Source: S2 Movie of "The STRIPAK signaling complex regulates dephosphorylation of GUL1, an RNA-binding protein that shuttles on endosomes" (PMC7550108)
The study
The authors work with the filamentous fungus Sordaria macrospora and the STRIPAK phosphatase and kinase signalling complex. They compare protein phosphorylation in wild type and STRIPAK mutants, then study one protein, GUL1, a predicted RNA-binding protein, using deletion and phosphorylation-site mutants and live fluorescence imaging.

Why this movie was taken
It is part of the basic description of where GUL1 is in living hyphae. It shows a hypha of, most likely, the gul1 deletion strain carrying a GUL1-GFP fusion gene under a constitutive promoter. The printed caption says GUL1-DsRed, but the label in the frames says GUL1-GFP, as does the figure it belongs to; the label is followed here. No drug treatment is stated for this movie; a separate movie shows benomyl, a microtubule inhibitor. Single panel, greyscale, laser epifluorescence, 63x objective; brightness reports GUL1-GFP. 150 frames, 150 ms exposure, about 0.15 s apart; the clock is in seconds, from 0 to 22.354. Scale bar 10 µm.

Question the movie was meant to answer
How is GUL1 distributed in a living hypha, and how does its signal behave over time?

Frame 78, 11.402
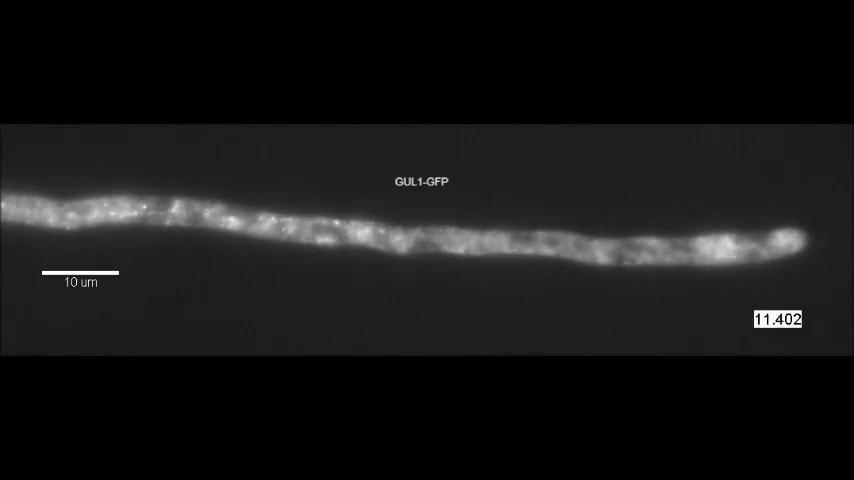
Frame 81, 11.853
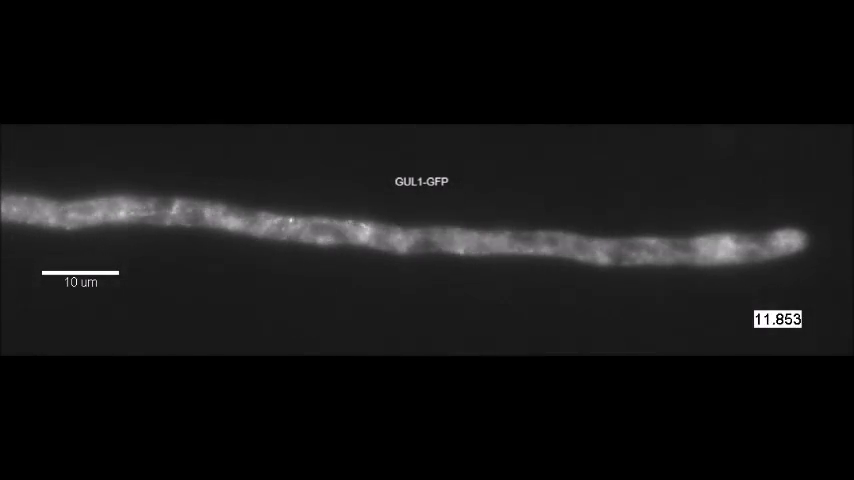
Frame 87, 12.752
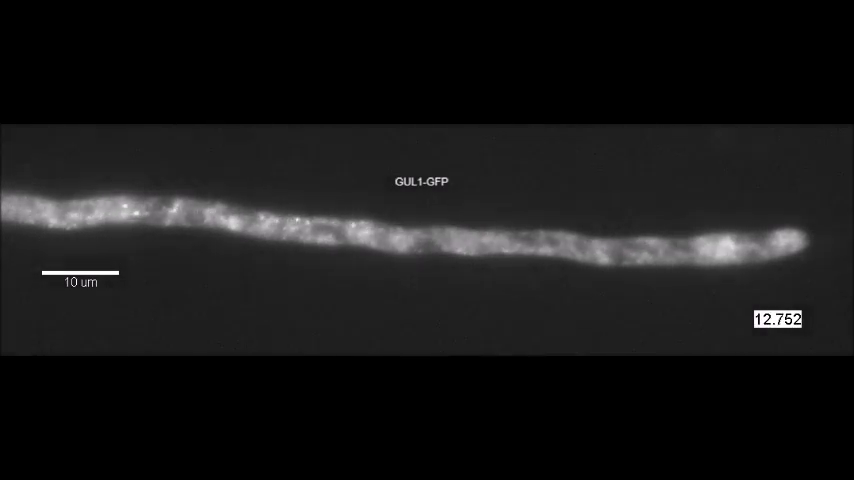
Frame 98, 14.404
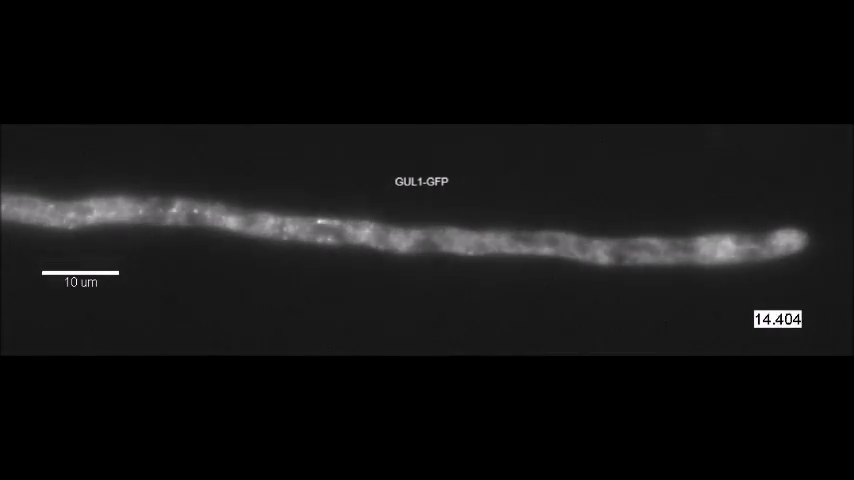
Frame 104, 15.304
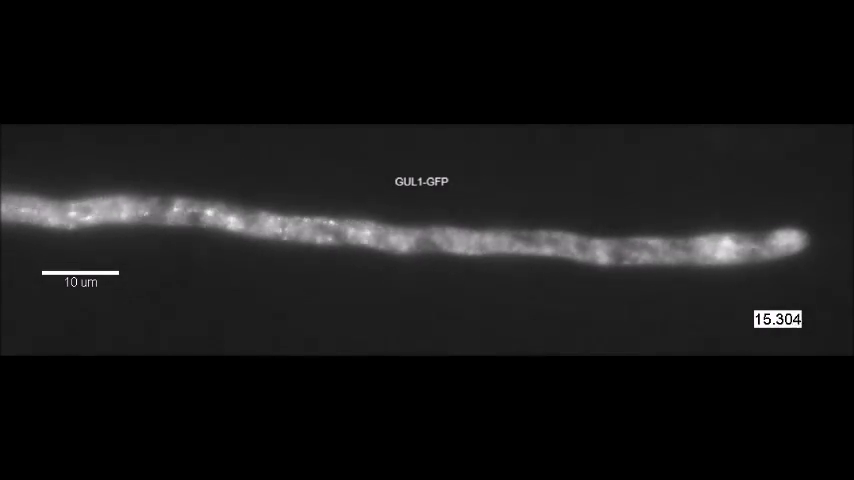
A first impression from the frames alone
GUL1 repeatedly fills and empties one site beside a single dark organelle region. Frames: GUL1-GFP gathers here at about 9.45-11.40 s, as two puncta at 13.35 s, at about 14.85-18.00 s with a loss near 16.05 s, and at 18.75-20.25 s. Some fillings coincide with a carrier running into the organelle margin, and one carrier probably turns back there. Established knowledge: motor cargo slows at obstacles and early endosomes contact other organelles. Inference: the site is either a bottleneck where cytoplasm narrows or a contact where GUL1 carriers dock on a nucleus or vacuole. Docking on a nucleus would be the more interesting case, as a possible place to load mRNA. Particles passing through focus could mimic part of this.

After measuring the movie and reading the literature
GUL1 particles pause either side of one organelle
GUL1 particles do gather now and then on both sides of one dark, possibly nuclear, patch in a single fungal hypha, but tests found no significant holding there, so ordinary stop-and-go transport is the likelier explanation and docking remains untested.

What could not be tested comes first: this movie has no organelle marker, no depth and no drug treatment of this hypha, so docking on a nucleus and its cause remain inference.

GUL1-GFP particles here run both ways, stop and restart. The first reader saw GUL1 repeatedly fill and empty one place beside a dark region and suggested a bottleneck or docking.

The gatherings are real, five of them in one hypha, but not at one place. They sit on two margins of a stationary dark region, about 3 µm apart: right at 9.9-10.5 s, both at 13.5 s, left at 15.0 s, right at 16.8-18.0 s, left at 18.9-20.1 s. The margins are uncorrelated (r = -0.08). The loss near 16 s is a switch between margins, and neither empties fully after 11 s. A visible arrival clearly starts 1 of the 5 gatherings, at 18.8 s; an outward run starts then too, but turning and exchange look the same. Another run ends there at 15.9 s without clear filling. A further particle passes without stopping.

Is the place special? Puncta are not enriched beside dark regions (16.3% against a shifted null of 20.2±2.5%). This organelle has 34% slow positions, and 83% of equal windows are at least as slow; its 4 slow visits are near the middle of other windows. Its variability ranks 13th of 34. On the other side, particles near dark regions overall are nominally slower (p = 0.10), the site is busier than most (only 14% of windows hold as many positions), and S10 gave a rim excess in one of five versions (p = 0.02; the others 0.095-0.77). GFP-Rab5 shows no excess of puncta. A weak holding effect is therefore not excluded.

In a separate benomyl-treated hypha local fluctuation is far lower, consistent with microtubule-based motion. The dark region may be a nucleus: GUL1-GFP is low at 26 H2A nuclei in S1.

The best reading is ordinary pausing and restarting of GUL1 carriers near an organelle (inferred, about 75%). Fungal early endosomes are known to pause and turn. The source paper reports GUL1 near nuclei, runs and microtubule dependence; its kymographs contain stationary and turning tracks. Neurospora GUL-1 is perinuclear in a stress-dependent way. Only the time course at this one organelle is left as new.

Fast two-colour imaging of GUL1 with a nuclear marker in many hyphae would decide it.

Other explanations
1. Crowding or bottleneck, about 12%. For: two runs end here; rims nominally slower (p = 0.10); the site is busy. Against: the organelle itself is not slow compared with other windows; one carrier passes freely. Not excluded. 
2. Specific docking on a nucleus, for example to load mRNA, about 5%. For: the paper reports some GUL1 near nuclei; the dark region is plausibly a nucleus. Against: no robust rim excess in S2 or S10 or for Rab5. Needs a nuclear and an RNA marker; untested. 
3. Particles crossing the focal plane, about 7% as the whole account. For: no depth information; L brightens slowly over the movie. Against: the 18.8 s filling starts with an in-plane arrival and the 16.8-18 s one is followed by an in-plane outward run. Probably contributes; the other episodes are not settled. 
4. Flicker or compression, about 1%. Against: survives normalisation, lasts many frames, moves coherently.

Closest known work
Nearest overall: PMC7550108 (source, opened): same protein, endosome-like shuttling, some particles near nuclei; no dwell analysis at organelles. 
PMC4148197 (opened): review stating that fungal early endosomes are bidirectional, usually pause before dynein rebinding, and turn by microtubule hopping or dynein binding. Same: pauses and turns need no special organelle; differs: not GUL1 or Sordaria. 
PMC10512220 (opened): Neurospora GUL-1 traffics on microtubules and aggregates associate with perinuclear areas/ER in a stress-dependent manner, citing Herold et al. 2019; ER co-localisation was rare in standard growth. Same: perinuclear association; differs: no filling time course in the passages read. Herold 2019 was not found by search and not read. 
PMC10662051 (abstract only): minimal dynein/kinesin-3 vesicles show runs, pauses and reversals. 
Left as new: only the time course of five gatherings at two margins of one organelle.

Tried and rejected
A first dark-region mask marked only 3% of the hypha and missed the target; replaced by a straightened, profile-normalised mask. A check's S10 and Rab5 numbers include clock and label text and were discarded; repeated trimmed. A check's S2 result agrees with a check (rim share 14.3% v 19.9±1.9%). In S10, whole-movie-median subtraction gave a rim excess (31.9% v 22.1±4.0%, p = 0.02); nuclei move there, so rims can brighten when a hole leaves (inference). Unsubtracted puncta gave p = 0.095, 0.51, 0.67 and 0.77 at rising thresholds, so it is not robust. S10 frames are ~0.7 s apart by its clock, too slow for run tracking. Rab5 slow fraction was 81.1% at rims v 82.4% elsewhere (subtracted) but 92.9% v 87.7% (unsubtracted) in a check, no shift test done. Automated S1 red/green correlation (+0.83) was discarded as dominated by hyphal outline or display mixing; masked measurement in a check used instead. A check returned no output. Automatic reversals (5; one falls at x 72, frame 85, counted as outside the rim) are too few to map.

